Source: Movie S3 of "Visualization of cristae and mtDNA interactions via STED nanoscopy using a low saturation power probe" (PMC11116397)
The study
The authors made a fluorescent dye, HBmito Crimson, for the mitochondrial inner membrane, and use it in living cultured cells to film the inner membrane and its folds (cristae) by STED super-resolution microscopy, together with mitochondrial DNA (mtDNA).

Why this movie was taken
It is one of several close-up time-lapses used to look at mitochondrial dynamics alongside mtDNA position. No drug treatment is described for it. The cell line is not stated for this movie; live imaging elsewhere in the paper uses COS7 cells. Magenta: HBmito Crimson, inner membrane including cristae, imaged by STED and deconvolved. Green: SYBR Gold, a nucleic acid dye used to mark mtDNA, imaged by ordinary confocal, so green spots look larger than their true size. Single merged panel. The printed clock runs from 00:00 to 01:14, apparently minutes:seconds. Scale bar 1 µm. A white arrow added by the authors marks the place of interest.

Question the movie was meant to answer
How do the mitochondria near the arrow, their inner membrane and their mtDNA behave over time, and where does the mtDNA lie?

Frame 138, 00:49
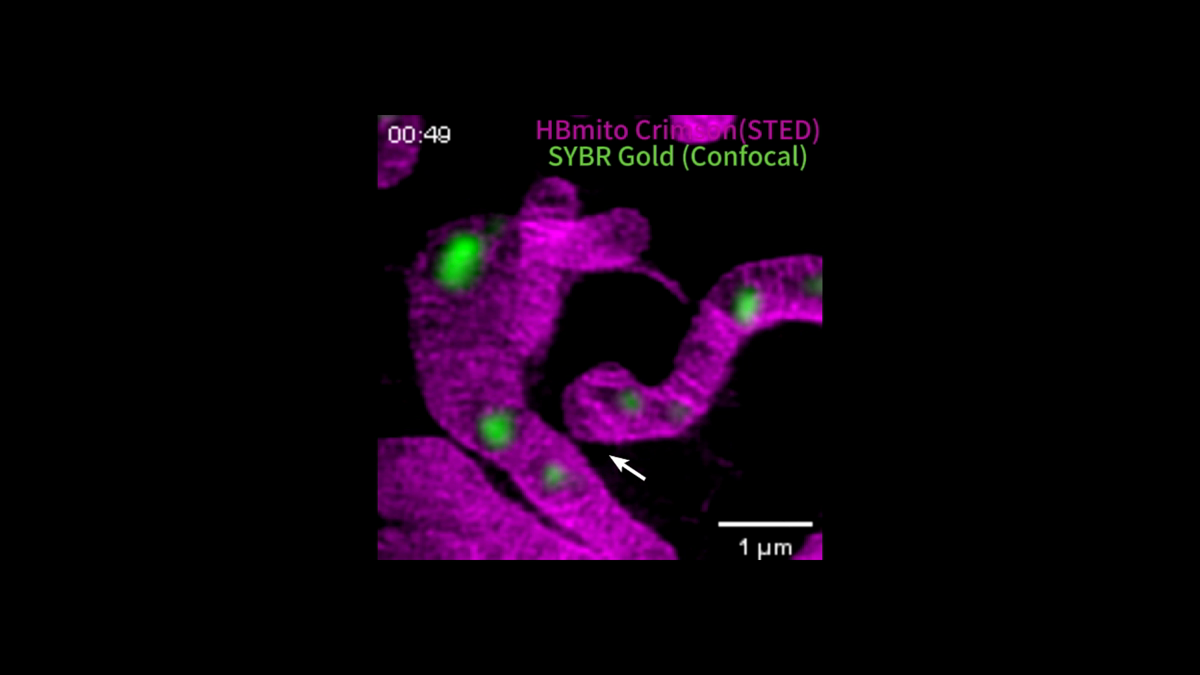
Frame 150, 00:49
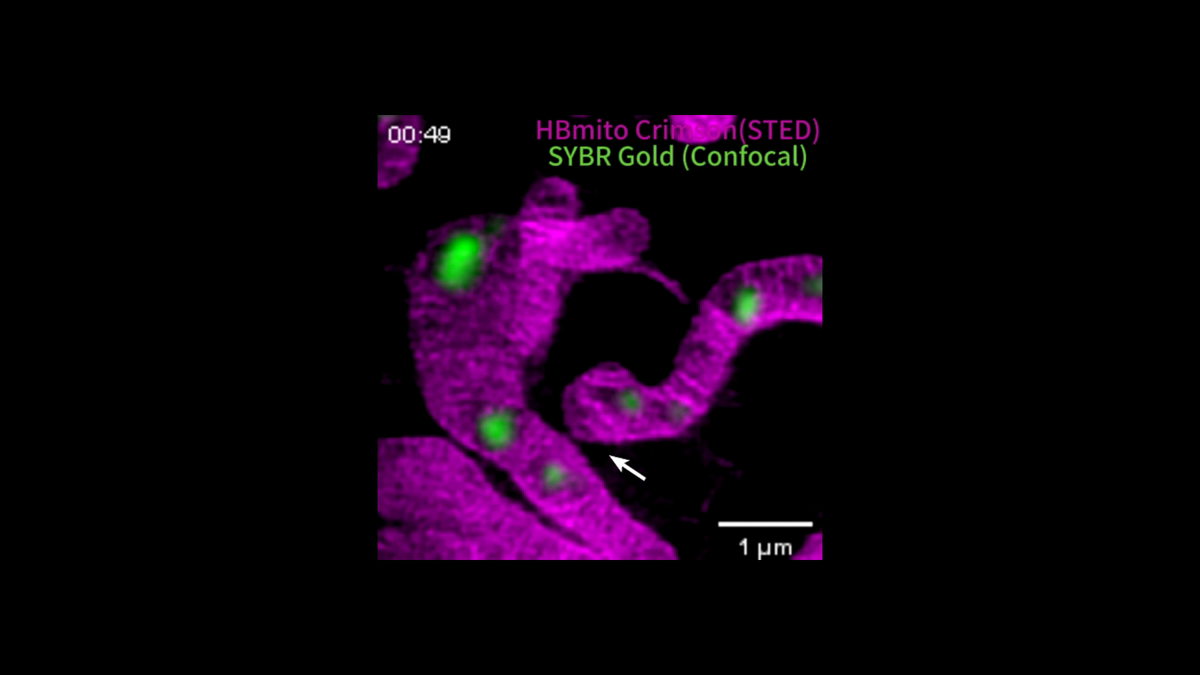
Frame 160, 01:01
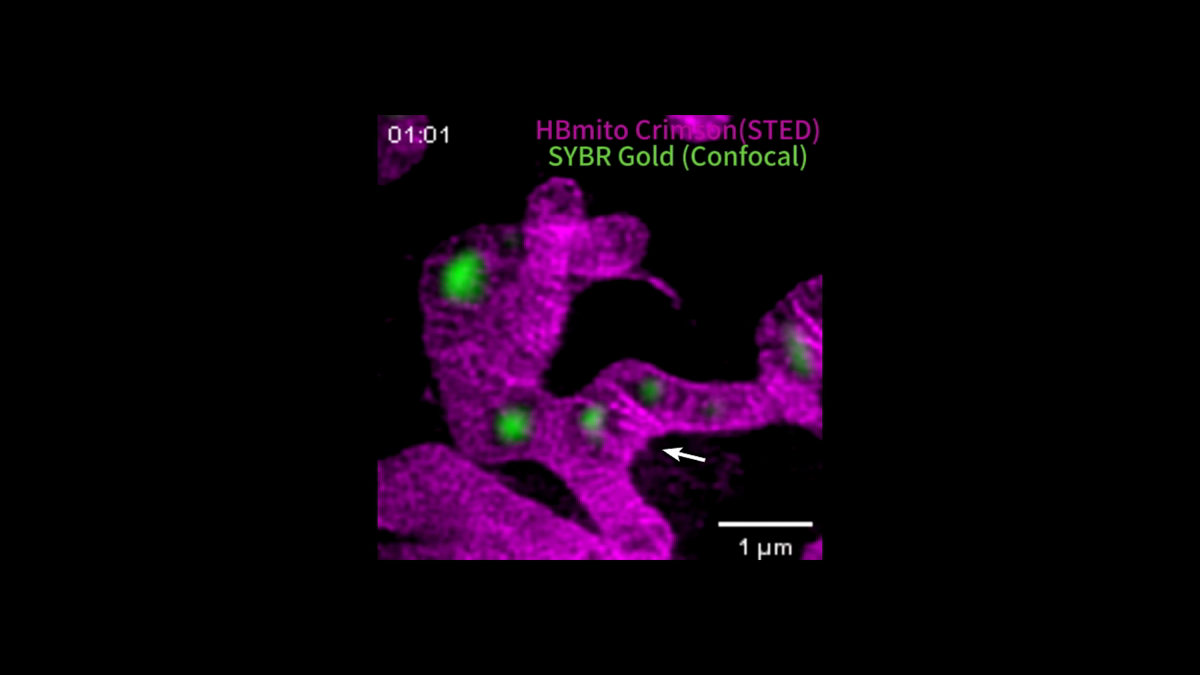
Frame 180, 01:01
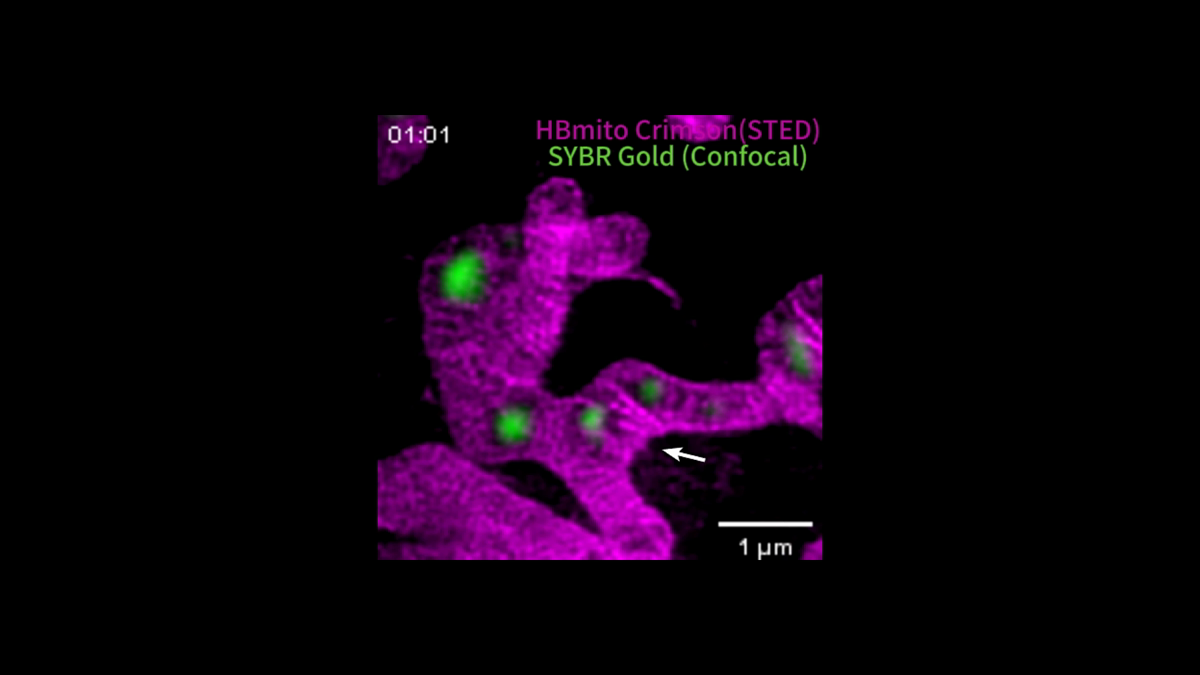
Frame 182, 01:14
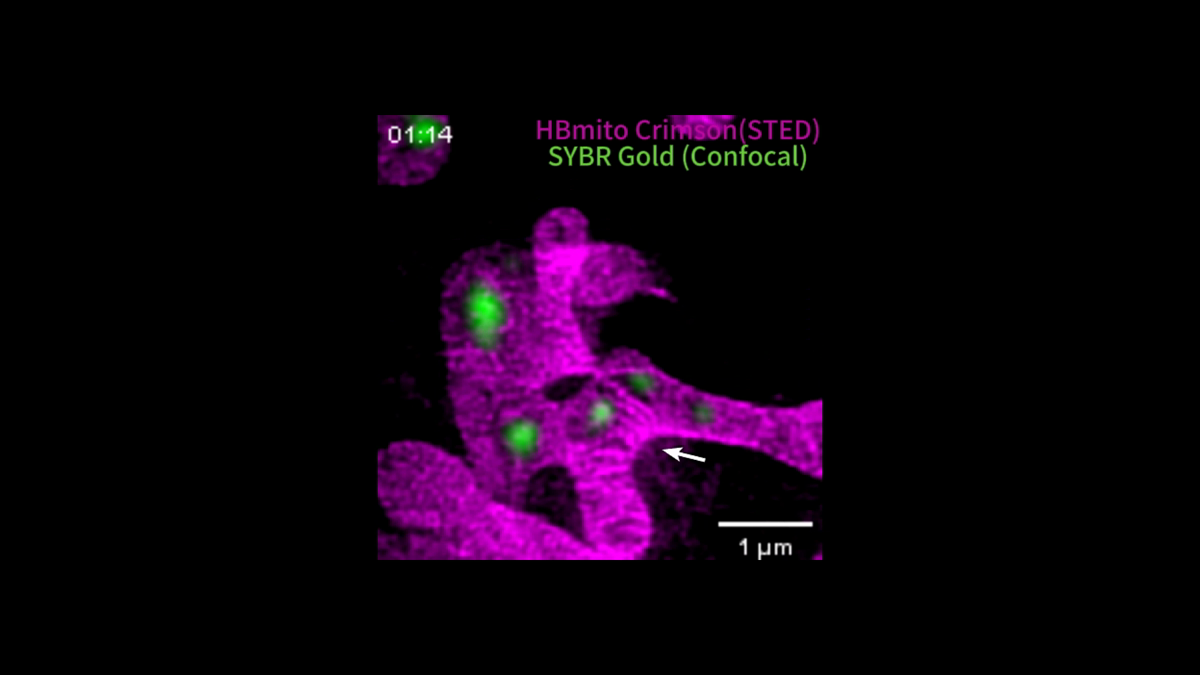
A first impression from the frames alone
Probable tip-to-side mitochondrial fusion makes a three-way junction with mtDNA from both partners beside it. Seen: at 00:49 the hook's lower corner and the neighbour keep separate outlines. At 01:01 the gap is gone, HBmito Crimson runs across a three-way junction, and the neighbour is kinked toward the hook. At 01:14 the hook is nearly straight, no gap has reopened, and the boundary beside the arrow is one smooth concave edge. Known: mitofusins join outer membranes and OPA1 joins inner ones. Inference: the partners joined within one 12 s interval. Each had a nucleoid near the contact, so the new branch point starts with mtDNA on both sides although no nucleoid travelled along a tubule. Overlap in projection is less likely but not excluded.

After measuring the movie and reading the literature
Two mitochondria join, forming a branch beside mtDNA
In one filmed event, a hooked mitochondrion touching its neighbour appears to join it between two images taken 12 seconds apart, making a three-way branch with mitochondrial DNA on both sides; the authors already report this, and the images cannot prove that the inner membranes fused.

A hooked mitochondrion with two nucleoids in its end lies against the side of a neighbour that also carries two. This is one event in one movie. The file holds only seven images, 12.39 s apart, so the event rests on one image before and two after. The decisive tests, an outer-membrane marker, matrix transfer and z-sections, cannot be run here.

The observation is right. Until 00:49 the outlines are separate, although the hook's lower corner already touches the neighbour to within the resolution limit. At 01:01 and 01:14 the inner-membrane signal between them is as continuous as within one mitochondrion: the connection level rises from 0.43-0.68 to 1.02 and 1.07, against 0.95-1.24 within the hook. The neighbour bends into the joint and the edge by the arrow becomes one smooth curve.

Is it fusion? Probably. Overlap should add brightness, as it does where two lobes cross in the same field (1.7-1.9 times). Where the hook tip would overlie the neighbour, brightness is 0.84-0.91 times that of the arms; but a striped band beside it is 1.4 times brighter. A missing gap proves little alone: a nearby pair scored 0.77-0.99 while pressed together. Bright stripes still cross between the nearest nucleoids, so docking, or outer-membrane fusion with the inner membranes apart, remains open. Movie S6 shows a more convincing endpoint, a shared space containing mtDNA; it is the only clear fusion among four other movies opened, and is side-to-side. A closed window at 01:14 hints at a second contact or crossing.

Nucleoids lie on both sides of the joint, 0.57 um apart at the end, and none is seen to cross. At 00:49 the contact was 0.75 and 0.45 um from the nearest nucleoids. That is not close compared with the same mitochondria's outlines (medians 0.41 and about 0.35 um), but 0.45 um is closer than the whole-movie median of 0.59 um. Whether mtDNA is specially near is therefore undecided.

The finding is not new. The Movie S3 legend, the text and Fig. 4c state the fusion, the new branch and the mtDNA from both partners, and Fig. 4h plots 18 fusion distances. Tip-to-side joining as the source of three-way nodes was established earlier, with the warning that overlay can mimic it. What remains is a caution: the claim that fusion occurs close to mtDNA needs a random-contact baseline, which I did not find in the text searched. My rough baseline varies between movies and cannot replace it.

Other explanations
1. Tight docking, or outer-membrane fusion without inner-membrane fusion (about 25% in all, part of it inside the 70% above). For: stripes persist between N2 and A, the band is 1.4 times brighter, no shared cleared space as in Movie S6. Against: smooth crotch and shared bending; cristae at branch points are striped too (Fig. 4b).
2. Overlap in projection (about 15-20%). For: one focal plane, the window and second crossing at 01:14, the brighter band, and about 0.4 um less path between N2 and A than tip length predicts (inference). Against: no brightness summation in the predicted overlap, versus 1.7-1.9 times in the control lobes.
3. Display or splice artefact (under 3%). Against: seven distinct images with continuous shapes and regular clock steps; Fig. 4c prints five of these time points.
4. For mtDNA nearness, chance: 79-81% of hook edge and 96% of neighbour tubule edge lie within 0.6 um of a nucleoid. Against chance as a general rule: whole-movie outlines are looser, 50% (S3), 45% (S4) and 34% (S5) within 0.6 um, while most of the 18 distances in Fig. 4h are below about 0.6 um.

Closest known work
PMC11116397 (source, opened): the nearest, same event, images and interpretation. Left as new: only my cautions (unfused inner membranes, overlap and a chance baseline are not discussed for this event in the passages read).
PMC11385563 (commentary, opened): repeats the branch-point and fusion-transfer conclusions.
PMC3486901 (passages opened): tip-to-side fusion gives three-way nodes; warns that overlay gives false branches. No mtDNA in those passages.
PMC7382495 (passages opened): live STED of inner membrane during fusion; no nucleoids in the passages returned.
PMC7478960 (passages opened): nucleoids ride thin tubules that then fuse; here none visibly travels along a tubule.
PMC6143240 (passages opened): validates SYBR Gold as a nucleoid dye.
PMC9725753 (search abstract only): ER nodes host fission and fusion machinery.

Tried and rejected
Wall-height test (is there more membrane between the partners' nucleoids than within one mitochondrion?): 136-139 across the joint after joining and 145 at 00:49, against 109-139 within one mitochondrion. The after-joining values sit at the top of the within range, so this leans slightly against inner-membrane continuity, but the test hardly separates even the visible gap, so it is not relied on. Outline distances in Movie S6 (median 0.42 um) were left out of the baseline because no independent scale bar was confirmed; they would favour chance. Saturation (0.2-0.9% of pixels) and repeated frames were checked and do not explain the joining.

